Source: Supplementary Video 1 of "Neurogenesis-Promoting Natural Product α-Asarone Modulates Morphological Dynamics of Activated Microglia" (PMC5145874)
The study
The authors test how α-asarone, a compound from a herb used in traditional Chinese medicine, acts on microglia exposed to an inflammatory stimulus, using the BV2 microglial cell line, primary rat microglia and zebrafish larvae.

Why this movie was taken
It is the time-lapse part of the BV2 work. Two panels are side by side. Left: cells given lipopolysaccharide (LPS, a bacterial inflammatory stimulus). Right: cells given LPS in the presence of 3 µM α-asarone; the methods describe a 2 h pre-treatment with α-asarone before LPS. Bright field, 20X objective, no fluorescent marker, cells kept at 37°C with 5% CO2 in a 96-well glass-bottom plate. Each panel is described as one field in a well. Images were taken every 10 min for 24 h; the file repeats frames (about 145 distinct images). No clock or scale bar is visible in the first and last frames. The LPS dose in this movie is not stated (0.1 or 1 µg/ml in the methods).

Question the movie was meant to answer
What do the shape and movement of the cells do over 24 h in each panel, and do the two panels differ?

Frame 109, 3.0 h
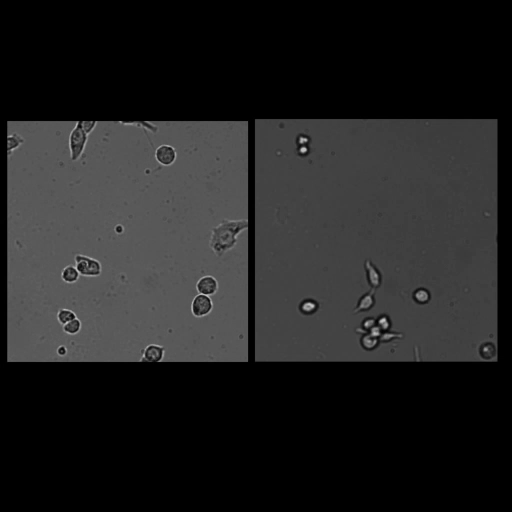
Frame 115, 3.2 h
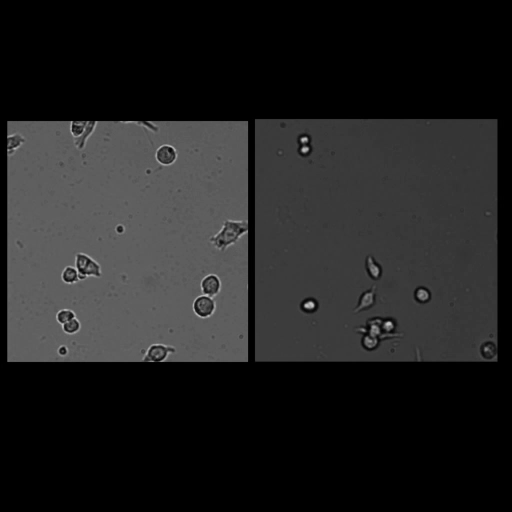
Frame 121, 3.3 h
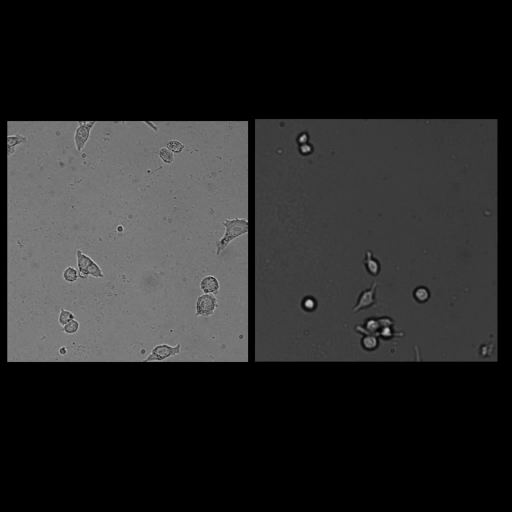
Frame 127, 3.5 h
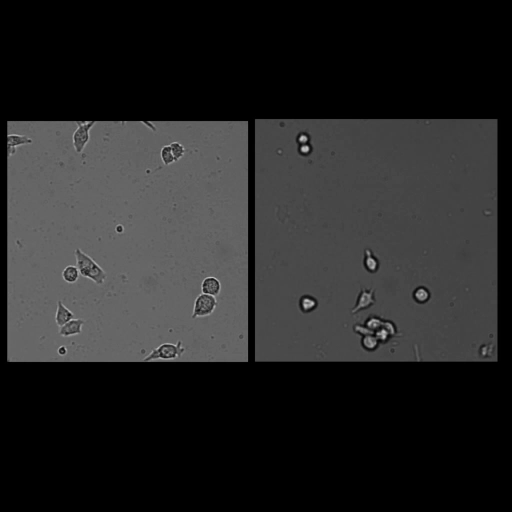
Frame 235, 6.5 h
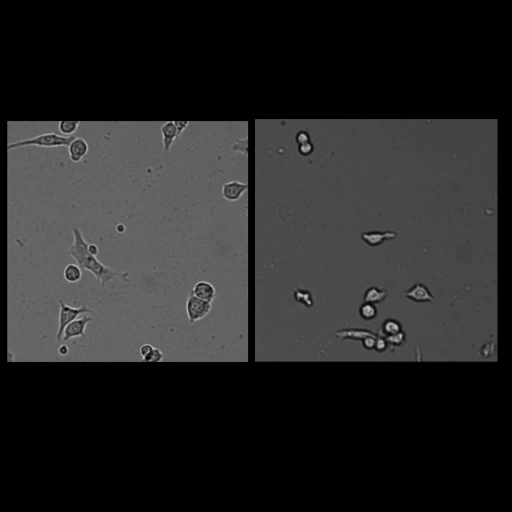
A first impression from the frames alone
One family shows abnormal divisions in two successive generations and in both branches. Seen: the founder becomes multilobed by about 1 h and yields an angular body with two nucleus-like profiles, a small round cell and possibly a smaller body. The two-nucleus-like cell becomes one large sphere at 12.7 h and breaks into several linked lobes at 13.5–14.4 h, but by 15.1 h the area holds only a spindle and a broad cell, so some lobes may have recombined. The round cell beside it, which appears to be the other product of the first event, blebs violently at 15.8–16.4 h, becomes two bodies at 17.8 h and one again at 18.5 h. Established: cytokinesis failure produces binucleate cells with extra centrosomes, which favour multipolar mitosis. Inference: a defect already present at 0 h may have been passed through the family. The summary treated these events mostly one by one; the link between them is what deserves attention. An aneuploid line, LPS stress or phototoxicity are alternatives.

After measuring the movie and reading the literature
One cell line splits abnormally twice running
In a film of LPS-treated microglial cells, one cell and its long descendant (2 of 2 divisions in that single line) break into three lobes instead of two and seem to leave a two-nucleus cell each time, while nine other divisions tracked in the same panel give two cells; the same sequence is already described in other cell types.

The claim needs labelled DNA and spindles, proof of one shared cytoplasm, and an untreated movie. None exists, so spindle type and cause are untested. What is seen is one line of cells in the LPS panel whose division is three-lobed in 2 of 2 successive events, against 0 of 9 other trackable divisions in that panel. Those nine were picked by eye and include one mother with her two daughters.

The founder is a sphere at 0.72 h and has three lobes in the next image. It leaves an angular body with two nucleus-like profiles and a smaller round cell. The reported extra small body is probably debris, since one was attached before division. The angular cell becomes one sphere at 12.6 h, is three-lobed at 13.56 h, and ends as a spindle cell and a broad cell that still shows two or three nuclear profiles at 24 h.

Before dividing, the founder's radius was ordinary (8.7-8.9 px against 8.0-9.5), whereas the later sphere reached 10.4 px, about 1.6 times its volume. The excess therefore arose during the movie. The 12.7 h interval matches a neighbour's family.

Several results go the other way. Right-panel cells also become multilobed and are followed by ordinary cells, so lobes do not prove a multipolar spindle. The round daughter has half the founder's volume, not a third. A dark line separates the two nuclei at 4.6-5.6 h, which leaves later fusion of two cells possible.

The second branch is not confirmed. The round cell does descend from the first event, but it neither grows nor shows mitotic swelling before it throws out beaded strands at 15.7-16.6 h, as a dying right-panel cell does. Death or collapse is favoured. Yet the body stays a textured sphere to 24 h and its refractility is not consistently higher than in live cells, so a failed division remains open.

A single multipolar cleavage with partial rejoining explains the long branch at about 55%; a blebbing bipolar division with a binucleate daughter is the main rival. Surplus centrosomes, aneuploidy and any effect of LPS or light are inference.

The passages, Figures 1 and 2 and the supplement text do not report it. The nearest paper opened, on chrysotile-treated lung cancer cells, states that after two of three daughters fuse, the fused cell enters a new multipolar mitosis. What remains new is one unlabelled BV2 pedigree.

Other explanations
1. Bipolar but strongly blebbing first division, with one daughter made binucleate by nuclear missegregation (about 25%). For: half-volume round cell; right-panel multilobed cells that resolve normally; a body already attached before division. Against: three distinct lobes at 0.89 h and a second three-lobed event.
2. Two separate daughters that stayed stuck together and fused before 12.6 h (about 10%). For: dark line between nuclei at 4.6-5.6 h. Against: they move and elongate as one body and become one sphere.
3. Lineage already unstable or polyploid at 0 h (about 10%). For: another two-nucleus-like cell and broad flat cells in the field. Against: founder size ordinary; second-branch defect unproven.
4. LPS or phototoxicity as the cause of any of these: cannot tell. The nine bipolar divisions under the same conditions argue against a strong general effect but cannot exclude a rare one; there is no untreated movie.
5. Imaging artefact: below 3%; focus shifts, but each event lasts many distinct images.

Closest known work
Nearest: PMC3071733 (opened). Same: tripolar mitosis in which two of three daughters fuse; the authors state that the fused cell had more than one centrosome and underwent a new multipolar mitosis at the next M phase. Differs: chrysotile-treated lung cancer line, tubulin label; observation of 2-3 h per cell.
PMC4891019 (opened): binucleate cells from cytokinesis regression after 4-16 h, mostly then multipolar; three-way telophase with two cells fusing. Differs: chrysotile, RPE-1 and LC-HK2.
PMC6721694 (opened): after spontaneous cytokinesis failure in unheated controls, 63.6% (MGC-803) and 70.8% (MCF-7) of the polyploid cells divided multipolarly. Differs: cancer lines, heat study.
PMC2669054 (opened): multinucleation by failed cytokinesis in sarcoma time-lapse. Differs: no such pedigree.
PMC4751386 (abstract only): RANKL-induced incomplete cytokinesis in osteoclast precursors.
Recalled lead, untested: a report that inflammatory stimuli including LPS block cytokinesis in microglia; searches 18, 23, 24, 29, 31 and 32 did not return it.
Left as new: only one unlabelled BV2 pedigree under LPS.

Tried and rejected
Dark-ring segmentation of live versus dead round bodies caught too few cells. Refractility: 90th-percentile contrast of the round body was higher than in live round cells at frame 699 (1.05 vs 0.01 and 0.46), 723 (1.40 vs 0.54), 831 (0.61 vs 0.36), 855 (0.62 vs 0.34 and 0.44) and 867 (0.54 vs 0.44), but equal at 747 (1.11 vs 1.11) and higher than one further live cell there (0.86); at 639 it was only 0.30. Footprints merged touching cells. Not decisive for death. The round-cell fits of a check at 3 and 8 h (4.6, 5.1 px) failed and were replaced by a check. The one-third versus one-half volume test for a tripolar first division leans against it (about half) but does not settle it, because clean daughters of the neighbour measure 0.31-0.53 of the founder. The first right-panel crop missed its cell and was redone.

